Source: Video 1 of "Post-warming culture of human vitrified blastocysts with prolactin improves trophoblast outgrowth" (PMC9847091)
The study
The authors warm discarded, vitrified human blastocysts donated for research, remove the zona pellucida, and culture them for a 120 min recovery period with or without 100 ng/mL prolactin. Each blastocyst is then placed alone in a drop of prolactin-free medium on a fibronectin-coated dish. They assess adhesion, the area covered by trophoblast cells growing out from the blastocyst, and trophoblast migration.

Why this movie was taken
It is a time-lapse example from the outgrowth assay. It is a single greyscale view with no apparent fluorescent marker, probably transmitted light, of one blastocyst outgrowth. Whether it is a control or prolactin-treated blastocyst is not stated. Time-lapse images in the study were taken every 10 min, from 48 to 72 h of outgrowth culture; the 144 frames would fit that 24 h window, but this is not stated for this file. No clock or scale bar is visible.

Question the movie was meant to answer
How do the extent and appearance of a blastocyst outgrowth and its cells behave over time in culture?

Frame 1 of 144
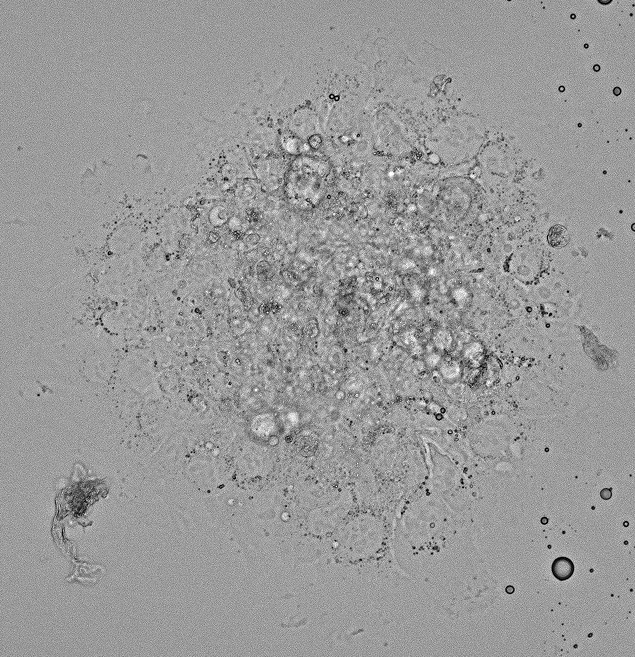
A human blastocyst has already attached to fibronectin and flattened into a broad trophoblast outgrowth, an in vitro stand-in for early implantation. In the intact blastocyst, the trophectoderm is an epithelium enclosing a fluid cavity and the inner cell mass. From other work, trophoblast cells engage fibronectin through integrins, then extend actin-driven lamellipodia and crawl outward, while some fuse into multinucleated syncytium. The experiment asks whether brief prolactin exposure before plating changes adhesion, spreading and migration; the drop itself contains no prolactin, so any effect would have to persist after exposure. This embryo's treatment is not stated.

No spherical blastocyst with an open cavity remains. The embryo now has a crowded, probably multilayered centre, surrounded by trophoblast so thin that its outer margin barely contrasts with the dish. Around the periphery, dark granules, probably lipid droplets or lysosomes, form arcs around clearer rounded areas that are likely nuclear regions of large, flat cells. Thin ridges between some of them suggest cell borders or folded edges. Rounded, vesicle-like bodies in the centre could be fluid-filled vacuoles, blebs or dying cells, and the inner cell mass cannot be identified with confidence. Whether the margin is advancing, stationary or retracting needs later frames.

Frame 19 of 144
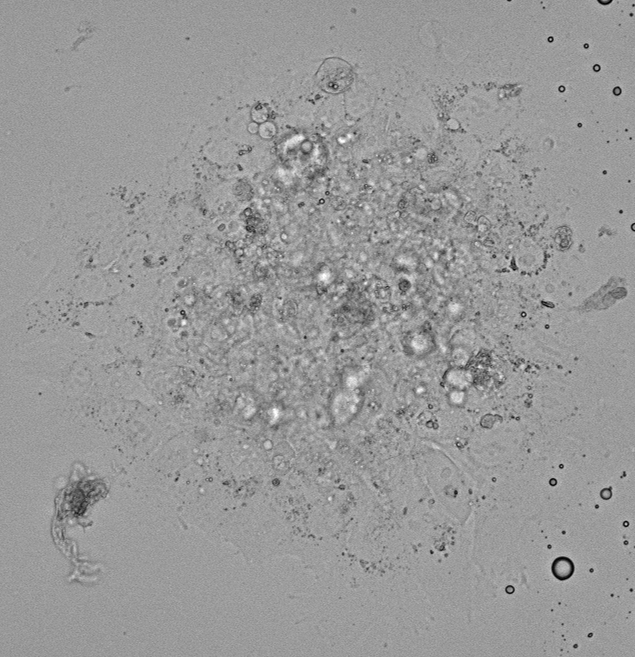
The trophoblast sheet is still spreading, but unevenly. On the left flank, granules that sat inside the former edge now lie well beyond it, shifting outward progressively over the interval, and faint, flat cell edges reach farther out at the lower left. The right flank barely moves: one granule-ringed clear area stays almost in place. Such asymmetry suggests that protrusion and adhesion are coordinated locally, probably by actin-driven lamellipodia gripping fibronectin, with granules carried along as the cell bodies follow. Along the lower border, granule arcs loosen into scattered groups, consistent with cells flattening or rearranging their organelles.

The crowded centre remodels too. Vesicle-like bodies near its lower right regroup, and bright ones appear or shift, though focus may contribute. Late in the interval, a large, thin-walled sphere with granules inside appears at the upper margin. It is probably a membrane bleb or a rounded, swelling cell; one appearance cannot establish death. Local surface instability therefore coexists with continued outgrowth.

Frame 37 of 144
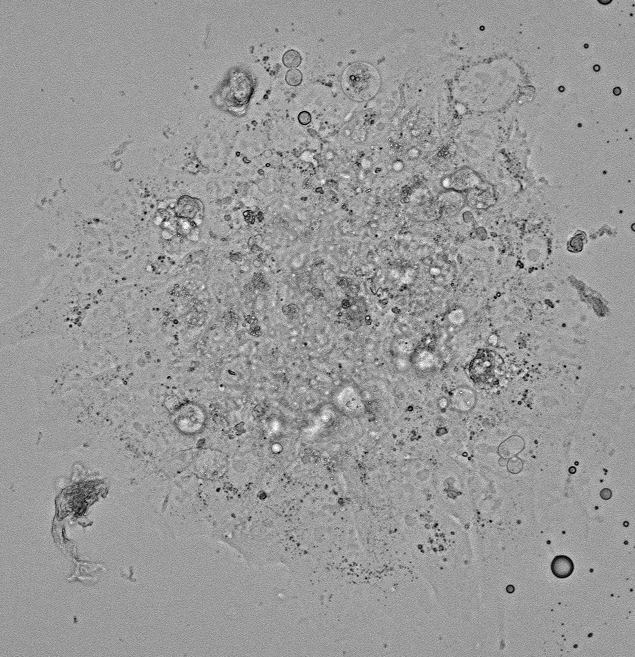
The outgrowth keeps thinning and extending, and one body travels out across it. Over the first two frames the vesiculated body of the upper centre moves about two of its own lengths to the margin, then stays at the upper-left edge, changing between oval, rough and folded shapes nearly every frame. Such reshaping fits a living, blebbing trophoblast cell better than a dead fragment, though three small vesicles beside it shift outward in the same steps, so a push from neighbours or flow may have helped. Fresh vesicle clusters appear late on the left flank, and paired, thin-walled blebs on the lower right. The granular sphere noted earlier still persists, whereas typical actomyosin blebs retract within minutes (PMC4632591), so it is more likely a swollen fragment or cell.

At the upper right, granules encircle a broad clear zone that holds several dim ovals resembling nuclei. That points to a flattened, multinucleated trophoblast with its organelles sorted to the rim, and syncytium is known from human embryos cultured in isolation (PMC9398450). A fluid-filled vacuole is less likely, but no label confirms nuclei or membranes. On the left, a granular process now reaches well past the earlier margin, while the lower-left edge advances little.

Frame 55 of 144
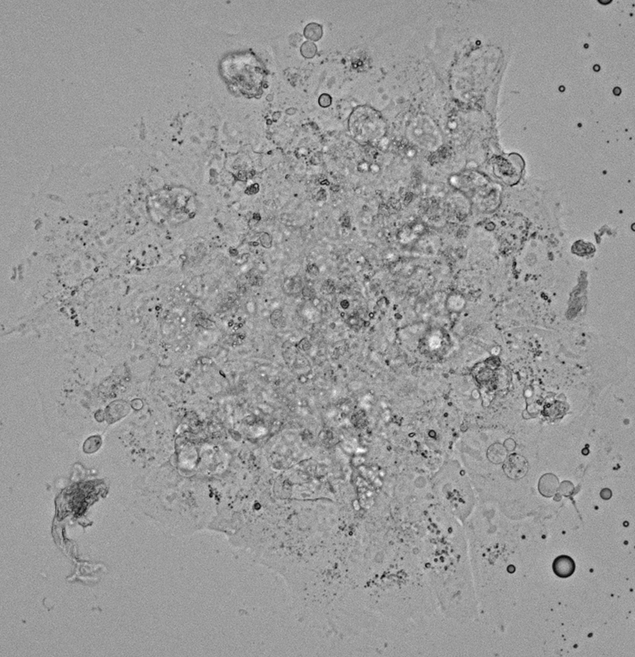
The outgrowth shifts from mainly spreading to a mix of adhesion, local retraction and blebbing. At the upper right, the large, probably multinucleated cell with the granule-ringed clear zone narrows, and late in the interval its outer side becomes a sharp, concave edge with a blebbed body at its lower end. That shape fits actomyosin tension pulling in a margin held at separate adhesions, so its earlier flattening has at least partly reversed. The left granular process has also thinned to a fine strand, probably a retraction remnant.

The granular sphere loses its wall early, in a single step, leaving its loose granules in place, which supports a swollen fragment that ruptured. Vesicles multiply at the lower right, where one pair drifts outward and comes to rest against a fine streak left by a thin cell edge that has just withdrawn. A threaded chain appears at the lower-left margin as a flat piece of trophoblast pinches into beads. These probably come from retracting or dying cells, though death is not marked here. In the upper centre, a curved edge gradually closes into a rounded profile, perhaps a cell rounding up or a swelling fluid-filled space.

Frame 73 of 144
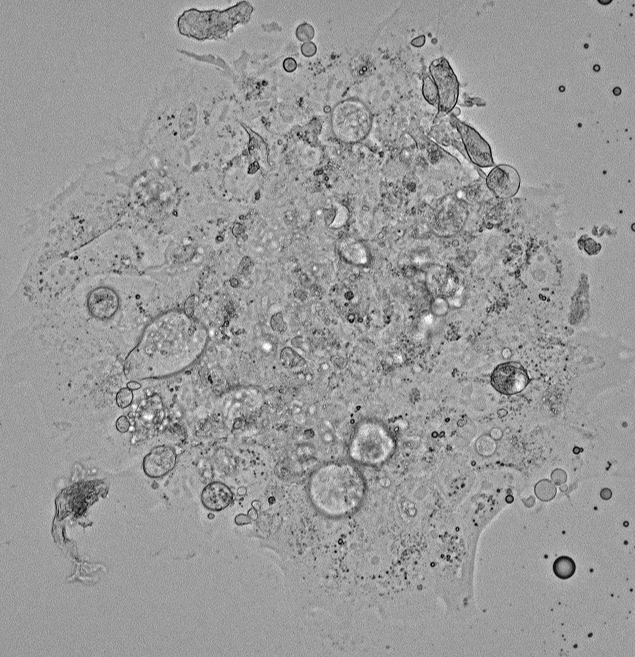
The outgrowth's cells are now rounding up and losing their grip in many places, while the thin sheet between them mostly holds. At the upper right, the cell already under tension collapses within one step, early in the interval. Its upper part froths with blebs for about three frames, then draws them in and becomes smooth, dense bodies, chained to a spindle and a blebbed sphere. Adhesion failure followed by actomyosin contraction would do this, and blebs that resorb suggest these cells are still alive.

In the lower centre, an elongated body becomes a large sphere beside a second one that rounds up from a vesicle cluster. A third, smaller sphere separates above it midway and fades within about five frames. All could be rounded trophoblast or fluid-filled blisters; their unequal sizes and the brief third sphere leave mitosis unsupported. A teardrop-shaped body swells on the left flank. On the right, the vesiculated body compacts into a dense sphere, while its swollen neighbour loses its outline in one step and leaves its granules in place, as rupture would. The lower-right margin bows inward, indicating retraction.

The rough body at the upper left elongates and moves well outside the sheet, reshaping as it goes. That strengthens the case for a migratory cell, though passive drift remains possible.

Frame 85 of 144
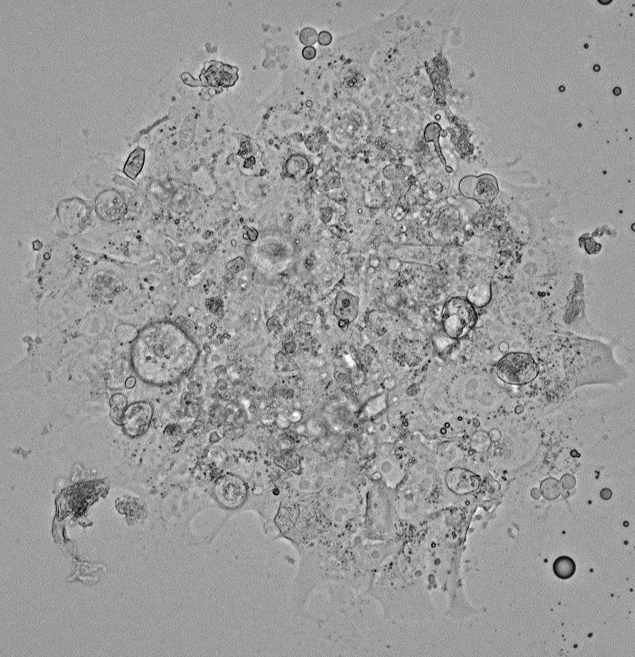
Two kinds of collapse now separate: fluid-filled blisters deflating and cells breaking down. In the lower centre, the smaller sphere vanishes first and the larger one frame later, leaving a continuous sheet with pale, probably nuclear ovals and no obvious wreckage. Fluid trapped under or within trophoblast would explain this, perhaps through residual trophectoderm-like ion and water transport, though rapid respreading of rounded cells is possible. Another sphere swells and fades in the upper centre, while the left-flank teardrop rounds up and persists.

By contrast, a rounded body drifts off the lower-left margin and abruptly becomes a granular remnant. The linked bodies at the upper right also crumble one after another, the lower before the upper. Loss of their smooth outlines fits membrane rupture and cell death, coming well after the contraction that formed them.

The lower margin becomes scalloped and the right edge draws into a tapered process, suggesting contraction between remaining adhesions. The rough migratory body leaves view. Nearer the sheet, a flat cell with long, thin processes draws them in over several frames and becomes a blebbed body, so this is a second cell losing its spread shape, not the migrant returning.

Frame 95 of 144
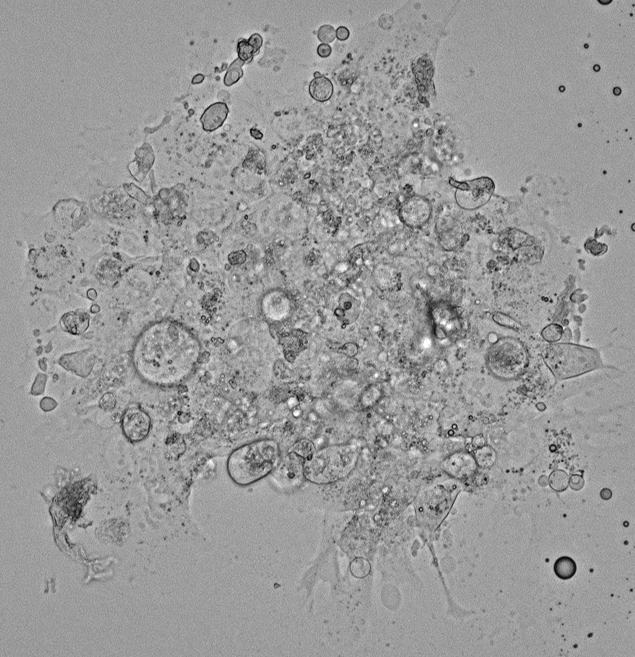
Adhesion is now failing along whole stretches of the margin, so the thin sheet that had mostly held is pulling back. At the lower left the edge recoils quickly early in the interval, gathering into a thick ridge. The trophoblast there then balls up into a row of large rounded bodies that outlast the recoil. This order fits actomyosin tension winning over integrin-fibronectin grip, with spare membrane and fluid swelling into blebs afterward; injury could also have weakened the grip.

Farther along the lower border, cells leave fine strands, and one tapers into a long tail that still ends at a distant foot, a typical retraction fibre. The tapered right process shortens into a discrete polygonal cell, supporting the tension reading, while the left margin breaks into small membrane-bound pieces.

The large left sphere stays unchanged, so not every swelling deflates. At the upper left, the blebbed body keeps extending and withdrawing lobes, suggesting active contraction. Beside it, flat trophoblast gathers into a lobed body and within about three frames becomes a smooth oval; another cell at the top does the same. Rounding here therefore runs from retraction through blebbing to a smooth surface.

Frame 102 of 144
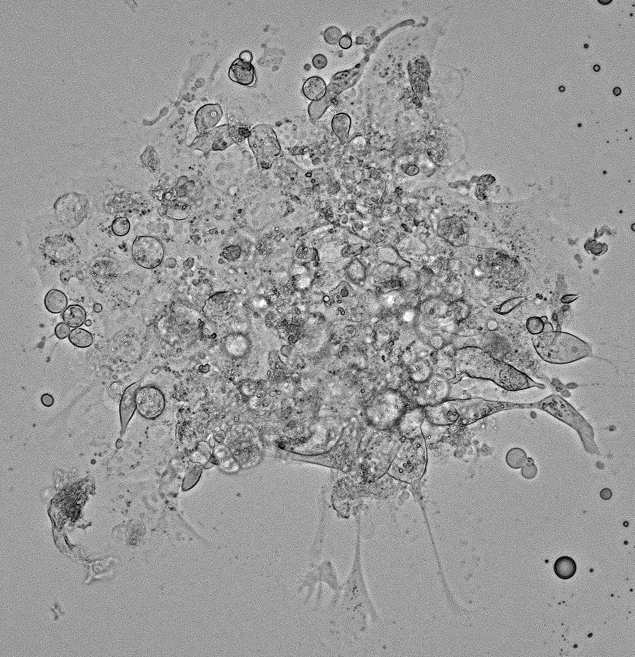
Contraction is now tearing the sheet into separate cells and drawing them back toward the crowded centre. On the right flank, a granular sphere collapses at the start, leaving a dense granular patch. The thin trophoblast below then gathers into sharp-edged folds by mid-interval, and late on it splits into two elongated cells or cords with a bare gap between them. The lower one stays tethered to an outlying spindle-shaped piece. Such strands fit actomyosin tension along the few surviving adhesions, with cell-cell contacts failing too.

Along the lower border, cell bodies shorten inward and leave branched retraction fibres on the fibronectin, while rounded bodies crowd together behind them, probably recoiled cells piling up. A spindle-shaped cell with a long process emerges at the top, by recoil or migration.

The large left sphere, stable until now, loses its rim in the last step and leaves a flat disc of granules. The big lower-border body fails in the same step, shrinking in place to a granular clump flanked by clear vesicles. Contents left where each body stood fit rupture of swollen cells, although a fluid blister collapsing onto granular sheet would look much the same for the first.

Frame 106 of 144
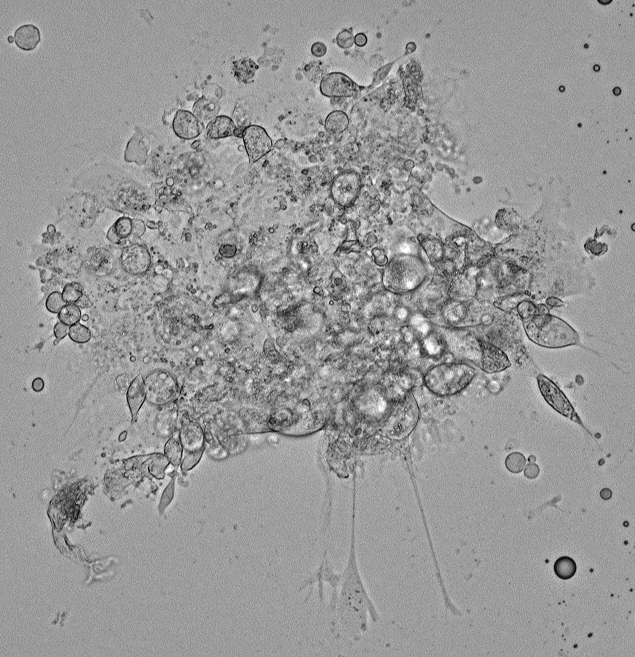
Contraction and failing tethers now turn stretched trophoblast into separate, compact cells. On the right flank, the lower cord gathers into an oval body and the outlying spindle shortens while the strand between them is still intact but thinning. It parts by mid-interval, leaving a smooth oval cell and a compact spindle with a trailing fibre. Because both shorten before the break, the cells' own pull probably draws the strand out until it fails, and the cord was indeed a cell. The long cell at the top likewise draws into a teardrop late on, favouring recoil over migration.

The sheet is still failing too. At the lower left, thin trophoblast gathers into folds and rounded bodies; at the upper right, a margin snaps back last into a taut, concave edge. The fibres and fan-shaped feet below hold, so fibronectin grip is lost patchily.

The blebbed body at the upper left becomes a granular remnant at the start, consistent with rupture and death. A large sphere swells in the right centre, either a blister or a rounded cell.

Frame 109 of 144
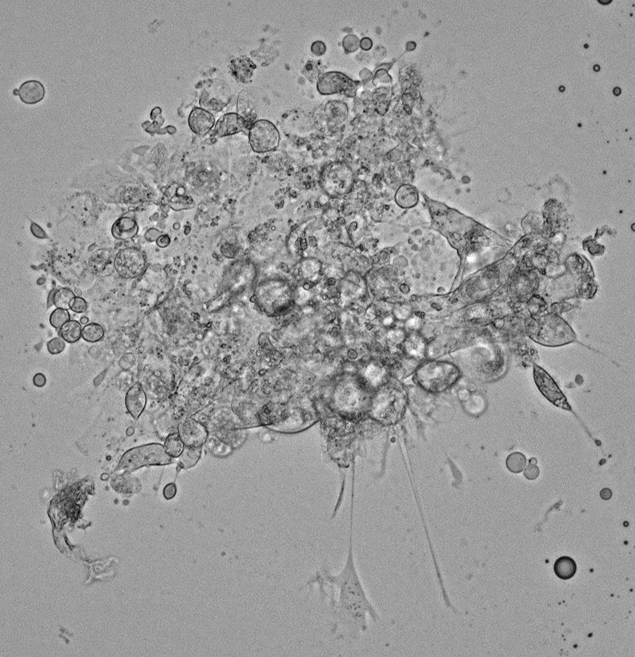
Contraction now tears the sheet from within as well as peeling back its edges. On the right flank, a clear opening appears abruptly at the start behind the taut concave margin, then stays rimmed by smooth, inward-curving edges. The margin becomes a triangular cell or strip pinned at its corners, and the trophoblast beside it gathers into cords ending in a thick, folded mass. Such arcs fit actomyosin tension between surviving adhesions after cells or their junctions give way; a residual membrane may still span the opening.

The large sphere beside it loses its bold outline as the tear opens and then fades, favouring a deflating blister, though focus may contribute. At the lower left, the folded trophoblast draws into a smooth, elongated cell, and its neighbouring spindle quickly rounds up. Along the lower border, one process breaks, stranding its foot on the dish, and another fibre shortens, while two long ones hold. Fibronectin grip can therefore outlast the cell's own connections.

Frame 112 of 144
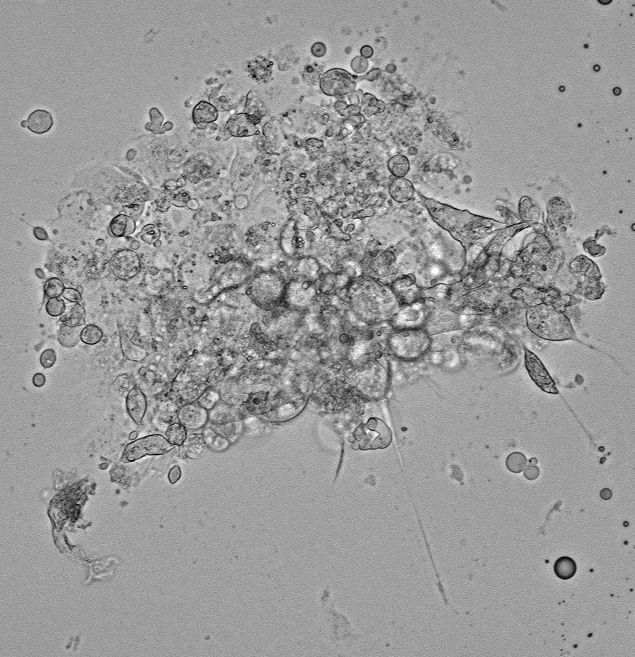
The last big anchors along the lower border are letting go, and the released trophoblast snaps back to the sheet. The long process with the fan-shaped foot holds at first, then its foot narrows into a granular body flanked by blebs. By the end the process is gone, leaving a faint granular patch on the dish, and a rounded, blebbed body sits just below the border. That order fits slow weakening of fibronectin grip followed by fast elastic and actomyosin recoil. The body may be the recoiled foot or the cell formerly above it. The neighbouring fibre still holds.

Rounding spreads elsewhere too: the top teardrop swells toward a sphere but keeps its neck, while the lens-shaped cell in the right centre loses its points and shifts inward, joining other swollen bodies. Beside them, the internal opening persists, but the triangular cell's outer edge becomes wavy, probably because tension there has slackened. At the upper left, a large sphere fades, consistent with another blister deflating, though rupture is possible.

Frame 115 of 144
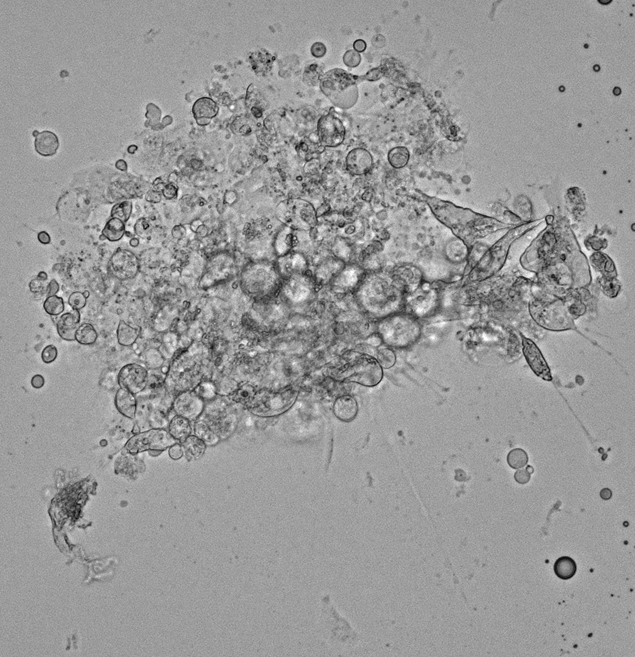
The outgrowth is still breaking into separate contracting units, and its right flank is tearing open a second time. A narrow slit between the cord and the folded mass, barely open at the start, widens steadily. The cord becomes a tapered spindle and the mass a polygon with smooth concave edges, both converging on one outer point. That geometry fits actomyosin tension focused on a few surviving adhesions as contacts between cells fail.

Along the lower border, the domed cell pulls in first, becoming a folded, rounded body, while its long fibre holds. Only at the end does the fibre fade to a faint track, through release or extreme thinning, so cell contraction precedes loss of this anchor. The blebbed body below consolidates into a sphere and ends closer to the border.

At the upper right, thin trophoblast gathers into a granular cord. The adjoining top cell ends with a smooth, clear bulge beside its granular contents, probably a large bleb where membrane has separated from cortex. Whether it retracts or ruptures is undetermined.

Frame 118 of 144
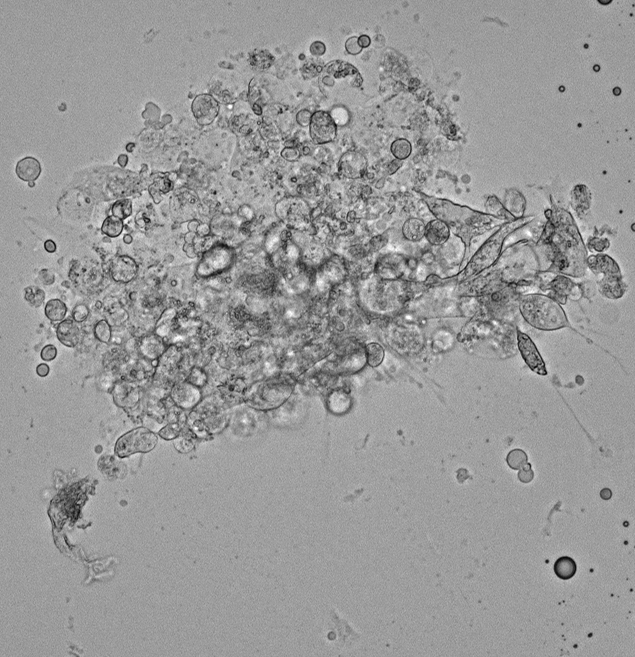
Swollen, rounded cells are now losing their surfaces faster than the sheet is retracting. The bleb left undetermined on the top cell enlarges for one frame, then vanishes abruptly, leaving a granular crescent with no clear boundary. That favours membrane rupture over bleb retraction, and the adjoining cord crumbles into granular clumps as well. In the centre, several swollen bodies lose their sharp rims and become pale or granular, and two spheres at the lower left do the same. Lysis or blister deflation could explain this; focus contributes, but neighbouring spheres stay crisp.

Other cells keep their surfaces and contract. On the right flank, the domed lower cell draws into a smooth oval with its retraction fibre intact. The folded mass above alternates: it puts out a clear, granule-free bulge on its inner side, tightens into a sharp-edged triangle, then bulges again as its granules gather along the outer side. Fluid pressure lifting membrane off a weakening cortex would do this. The elongated lower-left cell shortens too. In the internal opening, a sphere moves steadily inward and a darker one appears beside it; neither is half-sized, so division is unsupported, and loose drift is more likely.

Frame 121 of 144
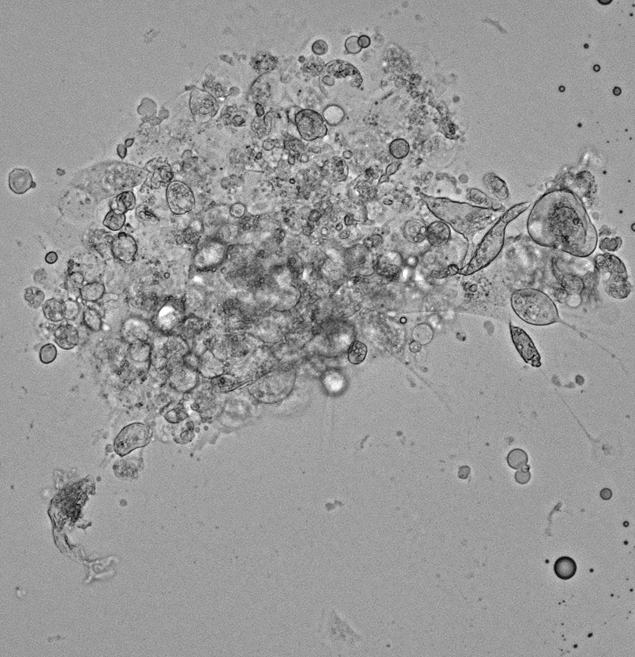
The right flank now shows the step from contraction to swelling. The folded mass rounds first at its inner side, where the clear bulge had formed, then within two frames becomes one large, smooth, convex body, with its dark granules gathered into a central clump inside a wide clear rim. It looks like a cell losing volume control: water probably enters and lifts the membrane away from the granular cytoplasm. Its outline is still intact, so lysis isn't shown, and a fluid blister over a collapsed cell is possible.

The neighbouring spindle also loses its long inner tether. It draws up to a curled, folded end, consistent with recoil of a released strand. Below it, the granular cell near the border disappears in the first step, leaving a clean, thin, concave edge and two small fragments, so detachment is as likely as rupture. The pale sphere beside it keeps its outline. The oval cell keeps its fibre, and the two spheres in the opening remain paired without dividing.

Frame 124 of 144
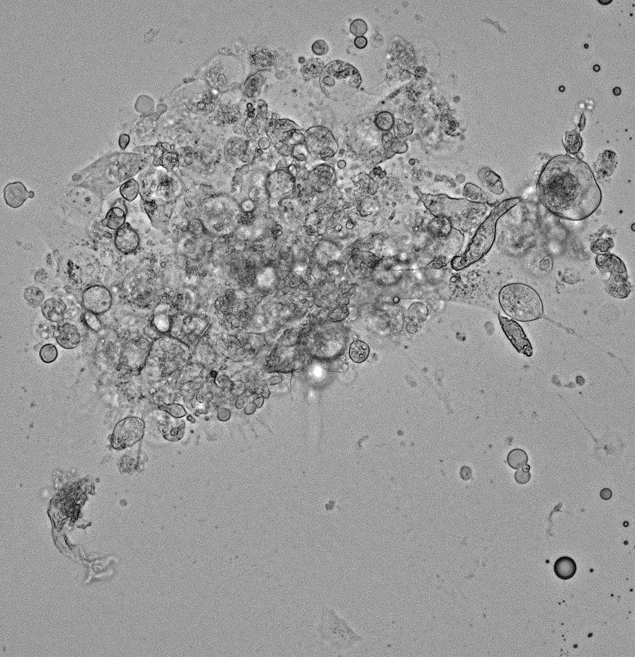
The swollen cell on the right flank is now settling into the shape set by internal pressure. It loses its corner and becomes nearly spherical over three frames, with its granules still packed centrally and its outline intact. This supports failing volume control, still short of lysis, although a blister over a collapsed cell isn't excluded.

Elsewhere the sheet keeps contracting. Along the lower border, the broad smooth body and the elongated cell across it disappear. The margin ends drawn inward as a row of small vesicles, with short radial fibres left on the fibronectin, consistent with recoil from many small anchors. Late in the interval, thin trophoblast at the top pulls back to a taut, concave edge, opening a clear gap. The oval cell shifts inward and rounds further, but keeps its fibre.

In the internal opening, only one of the paired spheres remains distinct, supporting loose drift or loss. The top cell's granular crescent again sits within a round contour, so I may have been wrong to favour complete membrane rupture there.

